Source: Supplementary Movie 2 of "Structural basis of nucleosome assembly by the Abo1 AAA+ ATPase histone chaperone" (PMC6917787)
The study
The authors purify Abo1, the fission yeast member of the ATAD2 family of histone-binding ATPases, and test in vitro what it does with histones H3–H4 and DNA, alongside structural work. No cells are filmed.

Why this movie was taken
It is the condition without Abo1 but with ATP, to compare with a movie made with both. In this single-tethered DNA curtain, lambda phage DNA molecules are anchored by one end to a lipid bilayer; buffer flow lines them up at a nanofabricated barrier and stretches them. Without flow, DNA recoils out of the thin layer lit by TIRF microscopy. Red is Cy5 on Xenopus histones H3–H4. In the protocol, the YOYO-1 DNA stain is washed out, 12.5 nM histones are injected and held with the DNA for 15 min without flow at 23 °C, then flow is resumed. One panel, 173 frames; frame interval, scale and the timing of any flow switching in this movie are not given. No label identifies the bright band along the top.

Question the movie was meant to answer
How much H3–H4 is seen on the DNA when Abo1 is absent and ATP is present?

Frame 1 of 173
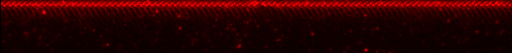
The system is a purified one: lambda phage DNA, about 48.5 kilobases per molecule, held by one end on a fluid lipid bilayer, plus Cy5-labelled histones H3–H4. Flow pushes the tethered ends against the barrier and stretches the DNA away from it. H3–H4 is very basic and can wrap DNA as a tetrasome, the core onto which H2A–H2B is added in a nucleosome. Free histones also bind DNA nonspecifically and tend to aggregate, so cells usually hand them over through chaperones. Here Abo1 is missing, so no ATPase is present to use the ATP, and the movie tests how much H3–H4 DNA takes up unaided.

In this frame, little H3–H4 is evident where extended DNA would lie: that region is dark, with scattered dim spots and a few brighter ones, and no long parallel lines of Cy5. The spots could be histones on DNA, or single complexes or small aggregates stuck to the bilayer. Loss of a spot when flow stops would favour DNA. The bright band is probably the barrier, by scatter or adsorbed histone. The short, evenly spaced slanted streaks beside it may be sparse histone on DNA near the tethers, but their regularity also fits barrier optics. The DNA is unstained, so its extension cannot be confirmed.

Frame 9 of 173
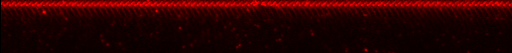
The DNA gains no visible H3–H4 over this interval: no Cy5 lines form along the direction of extension, and the region where stretched DNA would lie stays dark between sparse spots. The brightest histone complexes hold their positions to within about a pixel. Complexes stuck to the bilayer or glass would do that, but so would histones bound close to a tether, where stretched DNA hardly moves, so for the bright ones near the barrier steadiness decides nothing.

Among the dimmer complexes farther out, some stay fixed while others shift along the stretch axis from frame to frame with little sideways movement. That is how histones on flow-stretched, fluctuating DNA should move, so a thin population of H3–H4 is probably already on the DNA. Others fade or flicker out, through bleaching of a few Cy5 dyes, release, or motion out of the thin TIRF layer.

One complex beside the barrier becomes brighter by frame 5 and stays somewhat brighter, too small a change to count as loading. Nothing is lost in concert, so there is no sign of recoil.

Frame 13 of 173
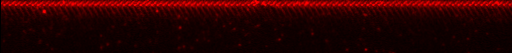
The DNA still takes up no visible H3–H4; the one clear change is a small loss. Of two neighbouring histone spots well away from the barrier, one holds steady through frame 12 and drops out in frame 13, while its partner stays in place, somewhat dimmer. A loss within one frame suggests that the spot held very few Cy5 dyes, perhaps a single H3–H4 complex rather than a large aggregate. Either the last dye bleached or blinked off, or the complex let go of whatever held it; one event cannot tell these apart. A general stop in flow is unlikely, because no other spots vanish with it.

Dim complexes farther out go on shifting along the stretch axis, as before, while some spots only flicker, probably through dye blinking and noise near the detection limit. The bright complexes near the barrier keep their places, which fits either surface attachment or DNA held close to its tether.

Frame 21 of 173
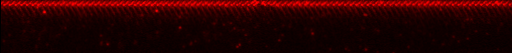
Unaided H3–H4 still does not accumulate on the DNA: single histone complexes come and go, but no Cy5 lines form along the stretch direction. Far from the barrier, the complex that dropped out in frame 13 is back at its old place by frame 15 and stays beside its partner through frame 21. Its return at the same site and brightness after two dark frames points to Cy5 blinking, not to loss of one histone complex and landing of another. Single disappearances in this movie therefore should not be counted as release, nor single reappearances as loading. Two other spots far from the barrier dim, one from frame 18 and the other by frame 20, probably through bleaching or loss of part of a multi-dye complex.

The brightest complex, near the barrier, shifts less than a pixel away from it between frames 18 and 20, no more than it has jittered before, and this does not show whether it sits on DNA or on the surface. Dim complexes farther out keep shifting along the stretch axis. Nothing disappears in concert, so there is no sign of recoil.

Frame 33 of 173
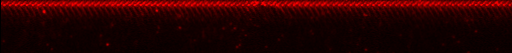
H3–H4 still does not build up on DNA without Abo1; the histone spots already present thin out slightly, with one exception. A spot at mid-distance from the barrier drops sharply between frames 21 and 23, another dims over frames 29–33, and the close pair far from the barrier weakens by the end. These staggered, local losses fit Cy5 bleaching or individual complexes letting go better than recoil. The exception, far from the barrier, brightens by frame 31 and stays bright in frame 33. Another complex may have joined it, or dark dyes recovered.

Other complexes at mid-distance still wander along the stretch axis, and one of them moves toward the barrier in frames 32 and 33, which could be ordinary fluctuation or the first slackening of its DNA.

In frame 25 alone, a narrow streak runs along the flow direction through much of the field, brightest at the far edge. Because it lasts one frame and leaves nothing behind, it is most likely a free histone aggregate swept past, not stable loading.

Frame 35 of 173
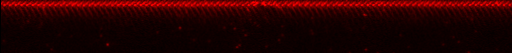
The histone complexes carried by DNA now leave the illuminated layer together, because the DNA is probably recoiling as flow stops. The two brightest complexes near the barrier both shift toward it in frame 34, the second also dimming sharply; in frame 35 only faint remnants are left, still closer in. Farther out, one complex travels from mid-distance almost to the barrier over frames 32–35, and many of the dim, wandering spots disappear as well. Without flow to stretch it, DNA coils back toward its tethered end and carries bound H3–H4 with it, over a longer distance the farther the histone sits from the tether. Bleaching would not move the spots, and complexes released into flow should be swept away from the barrier. Flow timing is not given, so a return on restretching would be the test.

Other spots, including bright ones far from the barrier, stay put and so are probably stuck to the surface. The barrier streaks also persist, which argues against histone on extended DNA there. DNA-bound H3–H4 without Abo1 therefore looks sparse and dim, but it involves many more complexes than the bright two.

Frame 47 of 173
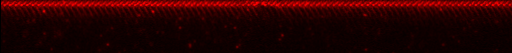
The DNA is stretched again, in all likelihood because flow resumes, and it brings its H3–H4 back into the TIRF layer. From frame 36 through frame 45 only fixed, slowly flickering histone spots remain, fewer than half the earlier number. From frame 46 two bright complexes stand close to the barrier again, and by frame 47 many dim ones reappear across the field, blurred along the stretch direction. Joint reappearance after a dark interval is what recoil and re-extension predict, whereas bleached dyes would not recover together. One of the bright pair is back within a pixel of its old place. The other lies at its old distance from the barrier but about three pixels along it, perhaps because the tether slid in the fluid bilayer before flow pressed it against the barrier again. Those histones probably stayed bound while the DNA was slack.

Much of the dim signal also returns to lanes that held it before the recoil, so it is mostly histone on DNA that is still moving, and only a minor part is likely to be free material carried in. Spots visible throughout the dark interval are best read as surface-bound. No continuous Cy5 lines form: loading without Abo1 is thin, but spread over many DNA molecules.

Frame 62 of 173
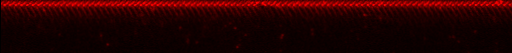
The DNA stays stretched through about frame 60 and then recoils again, carrying H3–H4 complexes that have survived at least one slack period. The two bright complexes near the barrier hold the same places from frame 47 to frame 60; by frame 62 both have dimmed and moved closer to the barrier. A complex near the far edge, which had been wandering by a few pixels along the stretch axis, has also begun to travel toward the barrier in frame 62, drawn out along its path. Its wandering and its inward run are what a histone near the free end of a DNA molecule should show, so it is on DNA rather than loosely held on the bilayer. Many dim spots across the field weaken at the same time.

Another spot close to the barrier and several farther away remain, as surface-bound complexes would.

Some Cy5 material is in transit: a bright spot lodges at the barrier by frame 55 and stays, probably an adsorbed aggregate, and a large bright streak near the far edge in frame 61 is gone in the next frame, most likely an aggregate swept past. No Cy5 lines form, and unaided loading remains sparse.

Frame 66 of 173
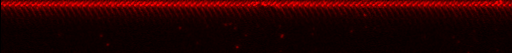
The DNA completes its recoil and stays slack, carrying its H3–H4 out of the TIRF layer. The histone complex that sat near the far edge runs inward across about a third of the field between frames 62 and 64, blurred along the stretch axis, and is out of view by about frame 65. The remnants of the two bright complexes near the barrier move only a few pixels closer to it before they disappear by frame 65. This graded retraction, large far from the tether and small close to it, is expected for a coiling polymer and not for free complexes, which would drift together. Faint patches just below the barrier fade over the same frames, probably more histone on collapsing DNA.

The remaining complexes, including a spot near the barrier and the bright ones far from it, hold their places with only flicker in brightness, as surface-bound histones would. With the DNA out of view, this interval cannot add to the estimate of loading without Abo1; it shows the surface background to be discounted.

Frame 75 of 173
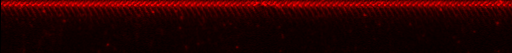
The DNA stays slack through frame 73 and is restretched by frame 75, bringing sparse H3–H4 back into the TIRF layer. Until then only scattered, fixed spots are visible; by frame 75 several complexes stand close to the barrier, with blurred dim ones farther out. The two bright complexes lost by frame 62 are back within about a pixel of their former places, and the one near the far edge returns there as well. Much of the dimmer signal again fills the lanes it filled in the earlier stretched periods. Return to the same places after a second slack period supports histones riding on DNA and staying bound through recoil, and leaves little room for free H3–H4 supplied by the flow. One of the bright pair comes back clearly dimmer, probably because its dyes are bleaching.

Surface-bound complexes change separately during the slack period. One far from the barrier is gone by frame 67 and another dims strongly from frame 71, through bleaching or release. Beside a bright far spot, a complex brightens over frames 70–73, at a site that was lit earlier in the movie, and is faint again by frame 75, so dye blinking is likelier than a new contact.

Even with the DNA extended, H3–H4 forms no continuous lines, so unaided loading still looks sparse.

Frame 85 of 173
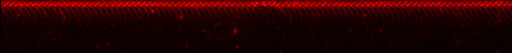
The DNA remains extended through this interval, but Abo1-free H3–H4 still does not accumulate along it. Several histone complexes near the barrier persist through frame 85. One of the pair that has twice left and returned dims abruptly in frames 83–84 and partly recovers in frame 85, which fits a complex with few Cy5 dyes left, blinking, better than release.

One bright complex near the barrier splits from about frame 80 into two that separate along the stretch axis: one part moves steadily closer to the barrier, against the flow, while the other shifts much more slowly. The two probably overlapped at first, with the faster one on DNA and the slower one on the surface or on a second DNA molecule; an aggregate coming apart is also possible.

Fainter complexes farther out wander along the stretch axis with little sideways movement throughout, dimming only gradually. They are probably sparse histones on fluctuating DNA.

In frame 85 a bright histone focus appears at mid-distance, with tails running roughly along the stretch direction. It could be H3–H4 on a DNA segment or a passing aggregate smeared by flow. Seen in one frame only, it is not evidence of stable loading.

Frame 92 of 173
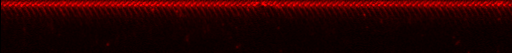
The DNA stays extended through frame 91 and then begins a third recoil, drawing its H3–H4 complexes toward their tethers. The brightest histone spot near the barrier holds its place through frame 91; in frame 92 it is dimmer and about two pixels closer to the barrier, and its neighbour is dim and closer in as well. The complex near the far edge has moved about five pixels inward, blurred along the stretch axis, another at mid-distance has also moved in, and dim signal weakens across the field. A shared inward shift that is larger farther from the tether repeats the earlier recoils and cannot be bleaching, although flow timing is not given.

A third spot near the barrier and several far ones stay put, as surface-bound histones would.

The tailed focus of frame 85 has moved away from the barrier in frame 86 and is gone by frame 87, so it was most likely a free aggregate in transit or a briefly held complex, not stable loading. No Cy5 lines formed beforehand, so repeated stretching has not revealed substantial H3–H4 loading without Abo1.

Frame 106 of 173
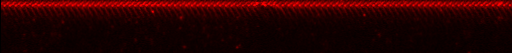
The DNA completes its third recoil by about frame 95 and is restretched by frame 104, bringing H3–H4 back into the TIRF layer. The two histone spots near the barrier that had moved inward by frame 92 are out of view by frame 95 and stay so through frame 102. Both stand clear again by frame 104, farther out than their frame 92 remnants, and the brighter one sharpens and moves slightly farther from the barrier by frame 106, as a complex on extending DNA should. Dim, wandering complexes return with them, so that several times as many spots are visible as during the slack period, mostly in lanes occupied before. These histones probably stay bound through repeated slackening. One complex that had returned after both earlier recoils, dimmer each time, does not come back; its stepwise dimming favours bleaching over release.

A third spot near the barrier stays lit throughout, so it is probably surface-bound. So was a bright far spot that lasted the slack period but fades in frame 104 and is gone by 106, through bleaching or perhaps detachment by flow.

No lines form, so loading without Abo1 remains low.

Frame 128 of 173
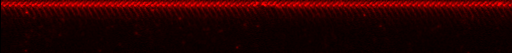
The DNA stays extended through frame 128 and gains very little: one new H3–H4 complex appears close to the barrier in frame 121 and keeps its place through frame 128. Its arrival at near full brightness within one frame suggests that a complex or small aggregate carrying several dyes landed, on DNA near a tether or on the adjacent surface. Whether it disappears in a later recoil should separate these.

Meanwhile the two complexes that ride on DNA weaken out of step. The one nearer the barrier dims slowly from about frame 116 and is only faint by frame 128, whereas its neighbour had already lost much of its signal by about frame 114 and then stays dim. Staggered loss favours bleaching or partial histone release. It is not recoil, because neither makes the inward run seen before and the faint signal across the field does not drop in frame 128.

The third, probably surface-bound spot holds its place. Dim complexes farther out wander along the stretch axis, many of them creeping toward the barrier over several frames, without forming lines. Unaided loading remains sparse.

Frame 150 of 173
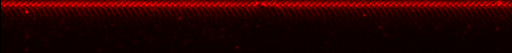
The DNA stays extended, and H3–H4 still does not accumulate on it. Faint signal across the field holds steady, with no joint dark interval. The outer member of the DNA-riding pair stays faintly visible at about its old place and is clearer again by frame 150. Its partner nearer the barrier does not clearly recover, so bleaching or release fits that one best.

Several dim complexes at mid-distance shift toward and away from the barrier while the brighter spots stay fixed. Some can be followed for many frames, moving more than twice as far along the stretch axis as across it, as histones on fluctuating DNA should. Several creep slowly inward and then return outward more quickly. Tethered DNA in shear flow is known to cycle in extension (PMC12377632), which may be what carries them.

Two other events add nothing lasting. A bright focus at the barrier in frame 139 is followed in frame 140 by two foci in the same lane, one well out from the barrier, and both are gone in 141; this was probably an aggregate brushing past or breaking away. A steady far spot looks elongated on and off up to about frame 132 as a dim neighbour flickers. Without another slack period, the bright focus that arrived in frame 121 cannot be assigned to DNA or surface.

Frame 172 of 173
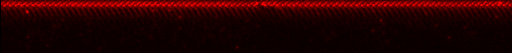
The DNA stays stretched, and its few H3–H4 complexes fluctuate with it. At mid-distance, one histone spot that left and returned with each recoil drifts toward the barrier, apart from a brief excursion away in frame 165. Another moves inward through about frame 163 and back out by 168, almost without sideways movement, and others make similar runs in their own lanes. Motion confined to the stretch axis points to histones carried by tethered, fluctuating DNA. It is not recoil: the complexes move independently, while a nearby spot present from frame 154 and a bright far one hold still, probably on the surface. The nearby spot had lit up briefly at the same site before, so it is probably a blinking complex rather than a new arrival.

The complex near the barrier that stayed lit through every slack period blinks repeatedly from frame 157 to 162, returns at its old place through about 170, and is gone again by 172. Since it is on the surface, dye blinking with few dyes left is the likely cause.

As the movie ends, no Cy5 lines have formed: without Abo1, despite ATP, visible H3–H4 loading stays sparse.

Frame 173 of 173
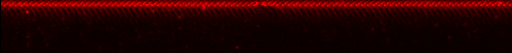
H3–H4 makes one more local appearance beside the barrier, but the DNA still shows no widespread loading. In this last frame a bright Cy5 focus stands just off the barrier, where frame 172 showed only the regular streaks. Its brightness suggests a complex or small aggregate with several dyes, landing on DNA near a tether, touching the adjacent surface, or simply passing. Similar foci have both lasted (frame 121) and left within two frames (frame 139), and no later frame tests this one.

Other bright complexes hold their places, the dim ones farther out remain scattered, and nothing suggests recoil. Without Abo1, ATP notwithstanding, visible H3–H4 is limited to scattered, dim complexes on DNA and some on the surface.

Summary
Lambda DNA, tethered by one end to a fluid bilayer, was held with Cy5 H3–H4 and ATP but no Abo1. Flow should stretch the DNA into the TIRF layer; without flow it recoils out.

The movie shows three such cycles, read from the histones themselves. Complexes run toward the barrier and vanish at about frames 34, 62 and 92, and reappear at about 46, 75 and 104. They move farther the farther out they sit: one near the far edge retracts across about a third of the field (62–64), whereas those near the barrier move a few pixels. From 104 to 173 the DNA stays extended. Spots that stay lit and still through the dark intervals are on the surface, and they bleach away steadily.

The DNA-borne histones are not only a few bright foci. Resolvable spots fall from about 83 to 37 per frame at the first recoil, recover to 76, and cycle again (24, 68, 16, 58), so roughly 40–50 mostly dim ones depend on stretching.

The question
Little H3–H4 is seen on DNA without Abo1, even with ATP: scattered, dim complexes and no continuous Cy5 lines, with no net gain during the movie. It is not zero. The stretching-dependent signal returns in each cycle, much of it in the same lanes.

In the companion movie with Abo1 and ATP, the same kind of flow cycle switches on about ten times as much displayed Cy5, also as spots and haze more than lines. Its barrier and surface spots are brighter too, and illumination, display and histone load may differ, so the direction is clear but the factor is not. Here DNA is unstained, flow times are not given, dyes bleach, and signal beside the bright barrier is hard to read.

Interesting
1. Unaided H3–H4 that does bind stays bound through slack periods. One bright complex returns within a pixel after two recoils, dimmer each time, then is lost, probably to bleaching; others return after the third. One comes back about three pixels along the barrier, perhaps because its tether slid. Binding would then be rare but stable. Fairly sure over these intervals; whether the histones form tetrasomes or nonspecific clumps is unknown. Test: restain the DNA, log flow switching, challenge with a salt wash.

2. DNA-borne complexes wander more than twice as far along the stretch axis as across it, and none move when the DNA is slack. Many creep toward the barrier and some then return outward quickly. Tethered DNA in shear flow is known to cycle in extension (PMC12377632); brief sticking or local compaction by histones is also possible. Sure of the anisotropy, unsure of the cause, since fast outward jumps are easily missed. Three spots lined up below one barrier focus late in the movie do not move together, so sharing one DNA is unproven. Test: label the free DNA end and vary flow.

3. Free aggregates pass or land: brief streaks or foci in frames 25, 61, 85 and 139–140, and foci at or near the barrier in 55, 121 and 173. They could inflate counts of loading. Moderate confidence. Test: count bleaching steps, compare DNA-free bilayers, and remove aggregates by centrifugation beforehand.

